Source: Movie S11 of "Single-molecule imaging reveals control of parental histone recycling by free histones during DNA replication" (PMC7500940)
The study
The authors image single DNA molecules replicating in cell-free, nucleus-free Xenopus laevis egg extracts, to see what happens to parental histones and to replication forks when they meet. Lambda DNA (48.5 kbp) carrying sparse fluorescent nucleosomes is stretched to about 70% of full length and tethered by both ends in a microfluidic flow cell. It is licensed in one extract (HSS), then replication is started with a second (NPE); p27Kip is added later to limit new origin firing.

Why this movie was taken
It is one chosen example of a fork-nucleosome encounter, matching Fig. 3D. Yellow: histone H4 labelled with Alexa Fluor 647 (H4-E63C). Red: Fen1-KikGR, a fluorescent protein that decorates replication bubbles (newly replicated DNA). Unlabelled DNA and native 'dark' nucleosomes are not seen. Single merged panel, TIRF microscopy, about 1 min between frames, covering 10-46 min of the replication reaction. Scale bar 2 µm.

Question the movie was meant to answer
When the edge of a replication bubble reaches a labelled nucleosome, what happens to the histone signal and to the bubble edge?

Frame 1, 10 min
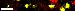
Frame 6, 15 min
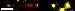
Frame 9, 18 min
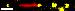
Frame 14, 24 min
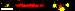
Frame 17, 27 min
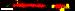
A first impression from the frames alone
An unreplicated interval shortens by about a quarter while the first bubble grows, then re-expands when the second bubble forms. Seen: centre-to-centre spacing of these two H4 foci falls from roughly 2.6 µm at 10-12 min to about 1.9-2.0 µm at 20-23 min, with no fork inside the interval. It returns to about 2.6 µm by 28-29 min, after the second Fen1 tract appears. The outer focus and the small far-end spot stay nearly fixed, so the cluster moves about 0.7 µm away from the first bubble and then about 1 µm back. The notes describe only the return. Inference: each growing bubble seems to take up extension from unreplicated DNA. Dark-nucleosome removal could lengthen DNA at the bubble, or positive supercoiling or nucleosome assembly could compact parental DNA. If so, focus motion without contact is expected, sliding calls need correction, and a single µm-to-kbp conversion is unsafe.

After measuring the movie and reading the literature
Growing replication bubble shifts distant unreplicated DNA
In one end-tethered DNA molecule, a stretch of not-yet-copied DNA shortened by about a fifth while a replication bubble grew 2 µm or more away, and its histone marker was displaced back when a second bubble opened inside that stretch.

The causal claim needs many sparse non-replicating molecules, measured histone-depleted molecules and a torsion test. None could be run here, and the one non-replicating movie opened (S7) shows comparable centroid changes, partly through uneven label loss. What follows is a sound observation in one molecule.

λ DNA here is fixed at both ends, so one part can lengthen only if another shortens. Spacing between the large cluster and the outer focus falls from 2.42 to 1.94 µm (20%) between 10-12 and 20-23 min, and is 2.42 µm again at 28-29 min. It survives all thresholds and windows tried. The cluster moves about 3.9 px out and 5.3 px back, while the outer focus, left spot and an off-axis spot stay nearly still during the approach, so it is not stage drift. The nearest visible fork is 2-3.4 µm away.

The finding needs one correction. The recovery starts when Fen1 signal appears inside the interval at 24 min, and by 27 min the interval is largely second bubble. Unreplicated DNA is not seen to re-extend.

The full sequence occurs in 1 of 5 replicating molecules. In S8 an interval shrinks from 27.4 to 23-24 px early on, but the focus on the bubble's other side also shifts left and contact at onset cannot be excluded. In S10 a far focus moves about 3.5 px outward without contact, with only one boundary labelled. In S13, where the bubble hardly grows, neighbours stay within about half a pixel. S9 cannot be scored, and its middle focus wanders about 2 px. Within S11 itself the neighbouring interval shortens less than uniform compression would require.

I favour redistribution of length for this molecule, at 0.6: bubble DNA spans more distance than the chromatin it replaced, and parental DNA takes up slack. The paper supplies slack-limited dark-nucleosome assembly and frequent eviction, not the connection. What takes up the slack is untested, and a similar-looking shift in histone-depleted extract (by eye) cautions against nucleosomes alone.

Fig. 3D plots the bend without comment. Sliding is scored as joint fork-histone movement of at least 3 px; a contactless shift of almost 4 px shows that size alone is not diagnostic, but the authors also require movement with the fork tip, so their calls are not overturned. The nearest opened work says nucleosome formation removes slack. Figs S3-S5 kymograms and the founding papers of the assay were not seen.

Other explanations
1. Stage/flow drift or localisation noise. Against: other spots do not follow; shift about 6 times the noise. 0.03.
2. Slow chromatin or conformational drift, coincident with the bubbles. For: S7 without replication, cluster spacing B-A 20.5 to 16.9 to 19.3 px in 11 min, confounded by uneven label loss from broad clusters; S9 focus B wanders about 2 px back and forth between two bubbles; the paper notes 'local drift' in HSS. Against: steady direction, reversal at the second tract, C still at 29-40 min. 0.25.
3. C slides along DNA, or label is lost unevenly within the cluster. For: C is a multi-dye cluster that changes brightness. Against: 3.9 px out and 5.3 px back exceeds its width change, and N moves the same way. 0.10.
4. Positive supercoiling compacting parental DNA: a subtype of redistribution. Untested; extract topoisomerase should relieve it (established knowledge); torsional constraint not established in what I read. 0.1 as main sink.
5. Loop extrusion in C-O: reported to be prevented by nucleosome formation on doubly tethered λ. 0.02.

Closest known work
Nearest: PMC8056035 (review, passages opened): nucleosome formation removes slack from doubly tethered DNA in extract. Same mechanical principle. Left as new: an interval without a fork shortening during growth of a distant bubble, and the reversal at a second bubble, in 1 molecule.
PMC7500940 (source, passages opened): same molecule in Fig. 3D and slack-limited chromatinisation; no link to bubble growth in passages read.
PMC7615807 (passages opened): cohesin pushed by forks in a related Fen1-mKikGR assay; differs because it is contact-dependent.
PMC10041109 (passages opened): interphase extract compacts DNA about 60%; no replication.
PMC6381796 (passages opened): nothing relevant.
The original Fen1-KikGR and early stretched-λ replication papers were not retrieved and remain unchecked.

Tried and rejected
Drift: rejected with off-axis and left spots. Threshold/window artefact: rejected over 15 settings. Repeated frames: none. 'Re-expansion of unreplicated DNA': rejected, the interval is then replicated. S7 as a clean null: rejected, clusters broad, saturated, losing label unevenly; its result still counts against specificity. S9: C lost by tracking after two frames, D too near a fork. S8 as a clean repeat: rejected, opposite-side focus R also shifts left (49.0 to 46.5 px), and the red edge reads 2 px from M in frame 3 before reading 5-8 px in frames 4-9. Uniform compression: not supported by N versus C.

